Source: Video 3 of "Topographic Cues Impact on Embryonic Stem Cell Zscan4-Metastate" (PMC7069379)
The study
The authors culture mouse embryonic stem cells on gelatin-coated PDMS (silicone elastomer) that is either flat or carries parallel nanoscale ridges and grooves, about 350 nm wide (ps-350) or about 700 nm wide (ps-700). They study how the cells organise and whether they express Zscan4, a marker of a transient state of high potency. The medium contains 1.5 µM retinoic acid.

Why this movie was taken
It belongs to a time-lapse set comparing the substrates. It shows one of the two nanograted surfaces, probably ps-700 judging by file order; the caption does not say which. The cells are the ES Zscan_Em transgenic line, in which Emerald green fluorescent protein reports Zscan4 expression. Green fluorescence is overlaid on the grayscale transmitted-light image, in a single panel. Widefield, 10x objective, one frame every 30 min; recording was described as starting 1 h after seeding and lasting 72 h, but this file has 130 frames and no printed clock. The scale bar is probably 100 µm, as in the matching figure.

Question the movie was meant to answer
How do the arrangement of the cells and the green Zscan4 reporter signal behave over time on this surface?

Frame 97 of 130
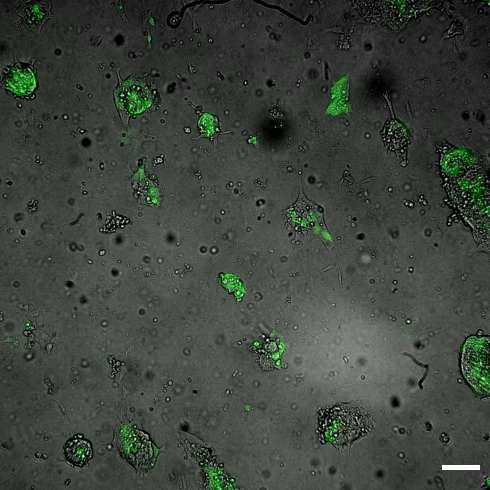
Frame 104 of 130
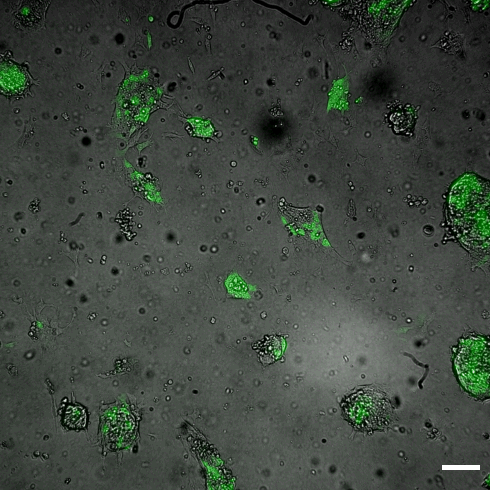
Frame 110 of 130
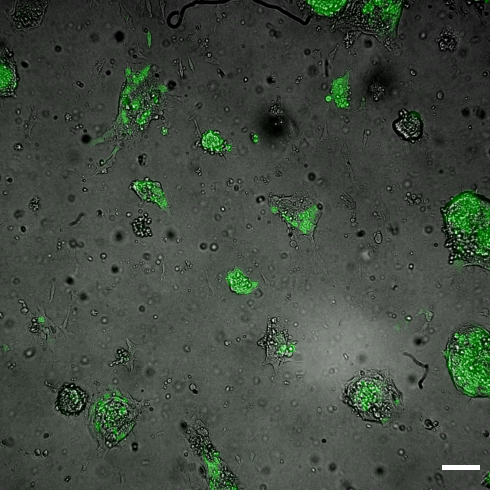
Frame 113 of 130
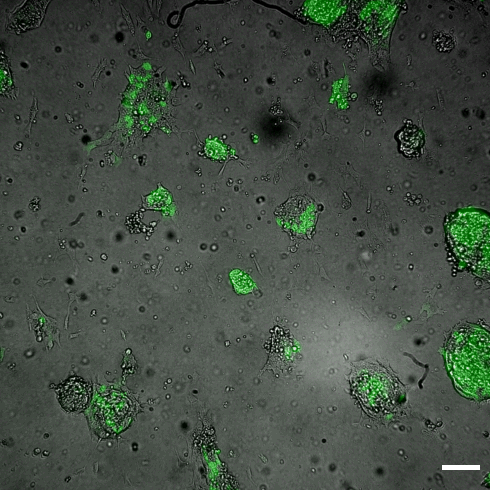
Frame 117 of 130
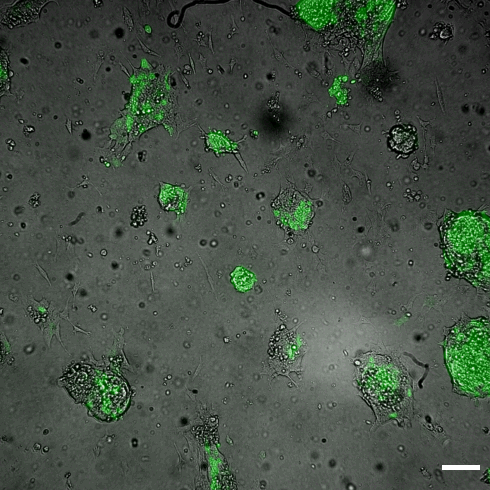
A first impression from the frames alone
Zscan4 reporter signal expands through one colony from a single flank, with no positive partner joining. The frames show Emerald confined to one flank at frames 96-100, reaching the middle by 107-113 and filling most of the core by 122-130. The notes record about twelvefold growth in positive area against about 1.6-fold colony growth. Reported Zscan4 activation is sporadic, in a few percent of ES cells at a time, so scattered new positive cells would be expected. A contiguous advance instead suggests activation passed between neighbours, a shared local condition such as packing, or rapid expansion and intermixing of one positive lineage. Rotation of a domed colony, or signal rising above the display threshold in thicker regions, could mimic it. Neighbour-to-neighbour spread is inference.

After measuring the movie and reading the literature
Green stem-cell reporter fills a merged colony
In one colony, formed when a clump with a small glowing patch merged with a dark neighbour, the glowing share rose from about 6% to 28% in 17 hours; the one-sided start follows from the merger, and spread from cell to cell is neither shown nor excluded.

What cannot be decided comes first. Whether activation passes between neighbours needs single-cell tracks, lineage labels and a matched unmerged colony. None is possible in this compressed widefield overlay. The one spatial test available, distance of new green from old green, came out close (9% versus 69% beyond 5 pixels; 15% versus 69% at one-hour steps). That favours contiguous growth, but scaling up an early frame gives the same picture, and the statistic is as low across all three movies. It does not discriminate.

The growth itself is real in the 1 colony examined. Positive area rose 11.5-fold between frames 96 and 130, from 160 to 1846 pixels, and 12.8-fold by a looser threshold and by summed intensity. Cell-free background did not rise in step. Green reached 28% of the colony and about half of its middle third, so 'most of the core' is generous.

The history changes the reading. Two colonies fused at about frames 62-70, green appeared in the product, and a flat green-negative colony merged with it at about 83-92. The flank is the positive partner's side. No positive partner joined after frame 97, as stated, but a merger just beforehand supplied the asymmetry.

Later growth was mostly, not wholly, contiguous. Two rim spots brightened apart from the main patch by eye, but automatic detection found only one isolated onset at half-hour steps and three at one-hour steps, fewer than a purely scattered model would suggest. The formerly negative third brightened unevenly, with dips at frames 118 and 128. A fast shift at frames 99-104 moved signal inward.

Positive area doubled in about 4.8 h, against a 10-14 h cycle cited in PMC4834046. Brightening, spreading or new activation must add to division. All 3 movies, flat included, brighten over the same hours. I favour time-dependent activation in a colony mixed by merger, plus rearrangement and a long-lived reporter, at about 60%. This cause is inferred. A second merger in this movie left much of the dark half dark at frame 122, which weighs mildly against contact induction.

The source paper shows the two endpoints in Figure 2B but not the course. PMC3857180 already reported inner, clustered Zscan4 cells and proposed paracrine action or proliferation. What remains is one live example. Figure 2B labels this field ps-350, the supplement ps-700, so no substrate claim is made.

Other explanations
These can act together. (a) Shared local condition such as packing in the dome centre: 40-50% as a contributor. For: middle third ends highest (37 versus 19 and 10); paper reports most signal in mid-planes of domes; published Zscan4 cells are inner and clustered. Against: a thicker centre gives more widefield light; thin skirt cells also turn green. Untested for lack of optical sections.
(b) Expansion and intermixing of the first positive lineage: likely contributor, about 10% as sole cause. For: contiguity, centroid shift. Against: area doubles faster than division, although thresholded area is not a cell count.
(c) Neighbour-to-neighbour induction: about 10%. For: 9% versus 69% proximity. Against: the same result follows from brightening plus threshold; separate rim spots; in the second merger much of the dark half stayed dark at frame 122, though it was followed for fewer hours. Not excluded.
(d) Rotation or tilting alone: about 5%. For: shift at frames 99-104. Against: summed green up 12.8-fold.
(e) Display artefact alone: about 5%. The overlay is coarsely quantised (about 8-level steps) and its excess clips at 104, with 30% of positive pixels >=96 at frame 130. Against: same fold-change at two thresholds; no general background rise.

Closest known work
PMC3857180 (opened at passages): nearest. In fixed mouse ES colonies Zscan4 cells are inner and clustered; the authors propose a colony paracrine effect or proliferation. Same: clustering, inner bias and the same two hypotheses. Left as new: one live example of a mixed, merger-derived colony filling over 17 h, with mechanism unresolved.
PMC4740454 (opened at passages): Zscan4-Emerald line, 1.5 uM retinoic acid, positives about 5% to 14% at 72 h, spotted colonies, a 30-min time-lapse (video not viewed). Differs: no spatial growth analysis in passages read.
PMC4834046 (opened at passages): live single-cell lineage trees of Zscan4-EGFP; activation in long cell cycles; long EGFP half-life. Differs: no neighbour analysis in passages read.
PMC6979039 (opened at passages): cites retinoic acid raising Zscan4 cells to about 20%, emerging within canonical colonies. No spatial dynamics in passages read.
PMC7069379: source paper, read. PMC6173785 (abstract in search only): intercellular transport patterning ES differentiation; different process.

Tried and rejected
First segmentation leaked across the field and was discarded; replaced by a centre-guided mask checked by eye. First adjacency test lacked bulk alignment and failed around frames 100-104; it gave 27% beyond 5 px versus 73% null and is not relied on. The second aligned only moderately (correlation about 0.4-0.7). Whole-field adjacency used no alignment and so counts motion too. Fixed-window colony curves are confounded by motion; only whole-field totals are used. The green-channel view mixes transmitted light and was uninformative. Rotation alone and background drift alone were judged insufficient. Not run because the data do not allow it: single-cell tracking, lineage, optical-section ratio.

